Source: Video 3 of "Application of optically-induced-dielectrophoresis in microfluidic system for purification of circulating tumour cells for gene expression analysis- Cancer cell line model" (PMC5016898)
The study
The authors spike human PC-3 prostate cancer cells into healthy donors' blood (500 cells in 8 ml), deplete red and white blood cells, then load the remaining stained cells into a T-shaped microfluidic chip. There, projected light patterns create electrical forces that move cells, intended to separate cancer cells from leukocytes.

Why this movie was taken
It is one of three clips accompanying the figure on the sorting procedure. The file has no descriptive caption; from its order and frames it is probably the fluorescence examination of cells gathered in the side microchannel (400 µm wide) after sorting, but this is inferred. Green: anti-EpCAM, marking cancer cells. Red: anti-CD45, marking leukocytes. Blue: Hoechst, marking all nucleated cells. Optical filters are switched to view the colours. Single panel; the vertical dark band is probably the channel. No clock or scale bar; few distinct frames, so the picture may hold still for long stretches.

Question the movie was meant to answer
Which of the markers are seen on the cells in the channel, and what cell types are present?

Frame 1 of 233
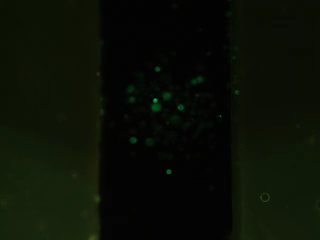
The cells that stand out in what is probably the side microchannel carry anti-EpCAM, which suggests PC-3 cancer cells. EpCAM is an adhesion protein of the epithelial plasma membrane, and this prostate carcinoma line retains a moderate amount (PMC7697545). Leukocytes normally lack it and instead carry CD45, a membrane phosphatase that tunes antigen-receptor signalling. Hoechst binds DNA, so it should mark both types but not mature red cells, which have no nucleus. In this kind of chip, projected light switches on a photoconductive layer locally, and the uneven electric field polarises cells and moves them; no such transport is visible here.

About a dozen cells label clearly, loosely grouped mid-channel, with a few more along the walls. Several show a bright rim around a dimmer centre, as expected for antibody on the surface of rounded, suspended cells. Brightness varies, perhaps because EpCAM level differs between cells, but the broad, hazy ones are probably out of focus, so their size and expression cannot be compared. Much fainter spots among them could be weakly labelled cells, deeper cells or debris.

This is probably a combined anti-EpCAM and anti-CD45 view: the channel walls glow with both emissions, as they do in a companion clip of the same procedure where CD45-bearing leukocytes show up beside an EpCAM-bearing cell. CD45-rich leukocytes should therefore be visible here, and almost none are. Hoechst must still show how many unlabelled cells are present.

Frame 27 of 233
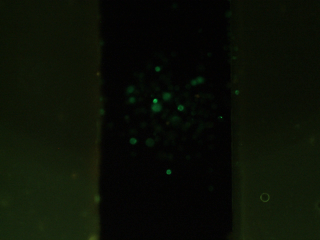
The gathered cells show no change, but this says nothing about their behaviour: one exposure is being held on screen, down to its grain, so it cannot show whether the fluid is still, whether cells adhere, or whether label is being lost.

The useful evidence here is which antibodies the cells bind. Nearly all labelled objects in the channel show anti-EpCAM without a matching CD45 signal, including the touching pair and the rim-stained cells. Only two or so small specks in the group lean toward CD45, and similar specks lie outside the channel, so they could be leukocytes, fragments or debris. In a companion clip taken before sorting, leukocytes in this type of view are numerous and stand out strongly, which makes a large CD45-bright contamination unlikely here. The many faint spots also look weakly EpCAM-like rather than CD45-like; they could be cells with little EpCAM, cells out of focus, or slightly autofluorescent fragments.

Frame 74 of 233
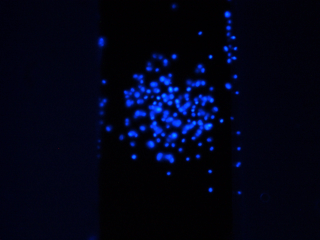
The gathered population contains far more nucleated cells than label strongly for EpCAM: Hoechst, binding DNA, now reveals more than a hundred nuclei packed into the same mid-channel group, with more along both walls. This is a filter change, not an influx. The field first goes dark, losing even the glow of the walls, like the blank gaps between filters in the companion clips, so the dark stretch is not a CD45-negative result. The EpCAM-bright isolated cell below the group then reappears as a nucleus only about 5 µm further along, so little flow acted between the two pictures.

Only about 15 of these nuclei belong to strongly EpCAM-labelled cells, but many of the rest coincide with the faint spots of the earlier view, which are therefore cells rather than debris. Those cells show a weak EpCAM-like signal and almost no CD45. They are probably PC-3 cells with little EpCAM, poor antibody staining or poor focus; dimly stained leukocytes remain possible. Some nuclei look larger, including one under an EpCAM-positive cell, but defocus and overlap make nuclear size a weak guide. Hoechst itself shows neither lineage nor viability.

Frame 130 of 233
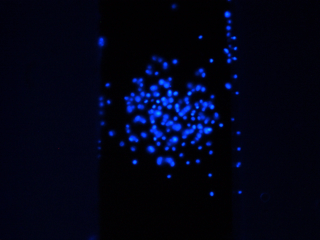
The gathered cells have drifted together along the channel, probably carried by a weak residual flow. Most nuclei in the group advance roughly 10-15 µm, about one cell diameter, using the 400 µm channel width as scale. The previous picture was held until this one replaced it, so the true elapsed time and speed are unknown, but the nuclei remain sharp, so they move little within an exposure. Most cells along the two walls, and one blurred cell further up the channel, stay put, so this is not stage movement. Fluid is slowest beside a wall, and those cells may also be stuck. A few cells near one wall do move, shifting inward as well as along.

The group largely keeps its arrangement, and touching nuclei travel together, as expected for passive transport rather than crawling or sorting. Electrical forces cannot be excluded, but no light pattern is visible. Most of the central cells are evidently not firmly adherent.

Hoechst staining is otherwise unchanged and adds nothing about lineage; matching cells between filter views must allow for this drift.

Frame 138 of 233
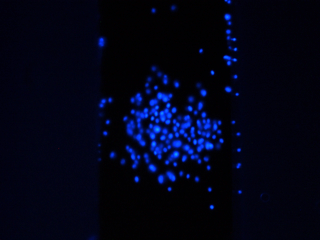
The nucleated cells are now swept much further along the channel, so the fluid carrying them has probably picked up speed. Most of the central cells advance about 40-65 µm between one picture and the next, against 10-15 µm in the previous step; the time between pictures is not shown, so a longer pause could contribute. A new cell enters from upstream. Some nuclei look stretched along the path, probably motion blur rather than deformation.

The cells no longer move as one raft: some overtake neighbours, gaps open and several clumps rearrange, as expected if loosely associated cells ride at different heights, where fluid speed differs, or brush the floor. Cells along one wall move only slightly or not at all, and the blurred mid-channel cell upstream barely shifts; it is probably stuck at another depth.

The shared direction still favours passive flow over selective sorting. Hoechst again shows only nuclei, so this motion adds nothing to the earlier reading of EpCAM and CD45.

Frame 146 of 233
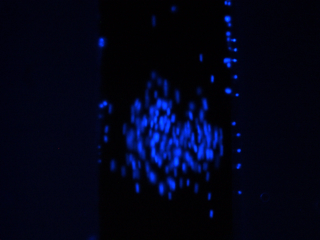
The nucleated cells are still being carried along the channel in the same direction, apparently by uneven flow rather than a steady current. Most of the central cells advance about 15-30 µm, less than in the previous step, yet nearly all their Hoechst-stained nuclei now appear as streaks. The streaks lie along the path, whereas stationary wall cells stay round, so this is motion during the exposure rather than nuclear deformation. Since the nuclei were much rounder a moment ago, the flow was probably slow then and has surged again, perhaps through pressure fluctuation or manual handling.

Streak length and displacement differ between neighbours, consistent with cells riding at different heights or dragging on the floor. Several cells along the wall I called nearly static creep forward by a few micrometres, so not all are firmly stuck.

The group stays together, with no selective sorting visible. The streaks now merge many nuclei, making counting and size comparison unreliable.

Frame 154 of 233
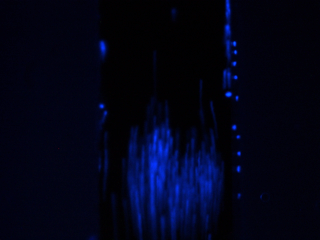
The flow surges harder, and the nucleated cells are driven downstream as nearly parallel streams. Isolated mid-channel nuclei smear into tracks roughly 100-130 µm long within one exposure, several times longer than before, and the leading tracks reach the downstream edge of view. The nuclei look dimmer because their Hoechst light is spread along these paths, not because dye or DNA is lost.

The stronger drag now also mobilises wall cells. Along one wall, several cells of the inner row streak about 50 µm, while most of the outer row creeps only 5-10 µm and stays compact. This fits slower fluid and more contact at the wall, though adhesion may also contribute. A cell on the opposite wall holds its place, ruling out stage movement. The blurred upstream cell, which I called probably stuck, advances about 13 µm, so it is mobile but slow, perhaps near the floor or ceiling.

Such collective movement suggests bulk flow, not selective sorting, and strongly and weakly EpCAM-labelled cells are carried off together.

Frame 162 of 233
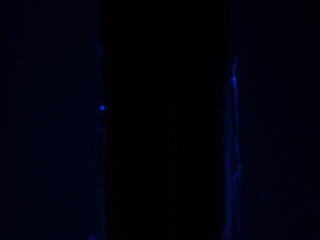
The flow surges again and strips the central nucleated cells from view: the whole mid-channel group is gone, leaving only a very faint line along the path downstream of the slow upstream cell, probably that cell's own track. Most were probably washed out downstream, though some could be moving fast enough to spread their Hoechst light below detection. One cell on the opposite wall stays compact, bright and nearly in place, so neither lost illumination nor stage movement explains this; that cell is probably stuck.

The other wall's cells now move too. The inner row merges into long, dim tracks, and the outer row, which barely crept before, draws narrow, jagged ones that probably follow irregularities in the wall. Slow fluid and friction therefore held most of the outer row, rather than firm adhesion. Both EpCAM-strong and EpCAM-weak cells were in the group, so its wholesale removal points to drag, not selective sorting.

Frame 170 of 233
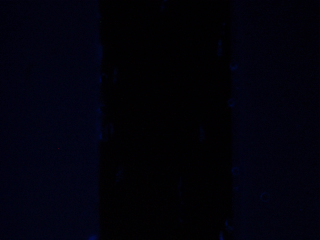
The flow has now cleared nearly all the brightly stained nucleated cells, including those along both walls. The inner and outer rows that were smearing into tracks are gone, and so is the compact cell on the opposite wall. I had called that cell probably stuck, but it evidently held only weakly and was probably pulled off by the surge. Background light and a bright object at the channel's downstream edge persist, so lost illumination is unlikely to explain the clearance.

A sparse set of much fainter objects is now visible. Those in the channel form streaks of about 40-60 µm, shorter than the earlier tracks, so the flow has probably slowed. Several at the wall are stationary, hollow rings lacking the filled Hoechst signal of a nucleus. They may be defocused cells, debris or tiny bubbles, and some may have been hidden by the brighter cells; a similar ring outside the channel was there before. They should not be counted as leukocytes or PC-3 cells.

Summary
The chip is meant to enrich PC-3 cells by combining depletion of blood cells with light-patterned electrical forces. Antibodies then report surface lineage markers, while Hoechst reports DNA. The movie is a series of held still pictures with no clock, so frame numbers give order, not elapsed time.

Frames 1-65 hold one exposure, probably a combined EpCAM and CD45 view. About a dozen cells in the probable side channel label strongly for EpCAM, several with a membrane-like rim, among many faint ones. Frames 66-73 are dark, probably a gap between filters. From frame 74 Hoechst reveals more than a hundred nuclei in the same group, so strongly EpCAM-labelled cells are a minority. The group has moved about one cell diameter by frame 130 and 40-65 µm further by frame 138. At frame 154 nuclei streak along the flow while the outer wall cells lag. The central group has gone by frame 162, and nearly all brightly stained cells by frame 170. This is probably bulk flow flushing out the collected cells, perhaps for recovery; a later chip of this type recovers cells from the side channel by pump suction (PMC6266761). Neither a light pattern nor selective sorting is visible here, although companion clips show light patterns leading single cells down a side channel.

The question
The collected cells show EpCAM and Hoechst, and almost no CD45. Strong EpCAM marks about 15 of the hundred-odd nuclei, supporting nucleated, probable PC-3 cells. The other nuclei tend to coincide with a weak EpCAM-like signal and are probably PC-3 cells with little EpCAM, poor staining or poor focus. The CD45 reading rests on the opening view: its channel walls glow with both emissions, as in the combined view of a companion clip, where about 40 of some 50 nuclei before sorting carry clear CD45 signal. Here at most one nucleus does, and only about two small specks in the group lean toward CD45. So a large leukocyte contamination is unlikely, but exact purity is unproven: CD45 staining is much dimmer in another companion clip, and no separate CD45 view is shown. Later frames show transport, not lineage.

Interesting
1. EpCAM labelling varies widely (frame 1), and most nuclei have only a weak signal. This could reflect real differences between PC-3 cells, which would make EpCAM-based counts too low. Confidence is low, because focus, staining and autofluorescence also vary. Pre-labelling PC-3 with a stable tracker before spiking, then measuring EpCAM by confocal imaging or flow cytometry, would test it.

2. Some EpCAM-positive cells are compact with small nuclei (the isolated cell, frames 1 and 74). They might be small or dying PC-3 cells, or leukocytes binding antibody non-specifically, though no clear CD45 supports the latter. Confidence is low, since defocus distorts size. A viability dye, isotype control, Fc blocking, separate CD45 imaging and single-cell genotyping would separate these.

3. Touching nuclei travelled together during the first drift, although several clumps rearranged by frame 138. Loose cell-cell adhesion could carry an occasional leukocyte along with PC-3 cells and lower purity, but crowding in shared flow explains it equally well. I am confident of the movement, not of adhesion. Two-colour tracking under stepped shear, with and without EDTA or DNase, would test this.

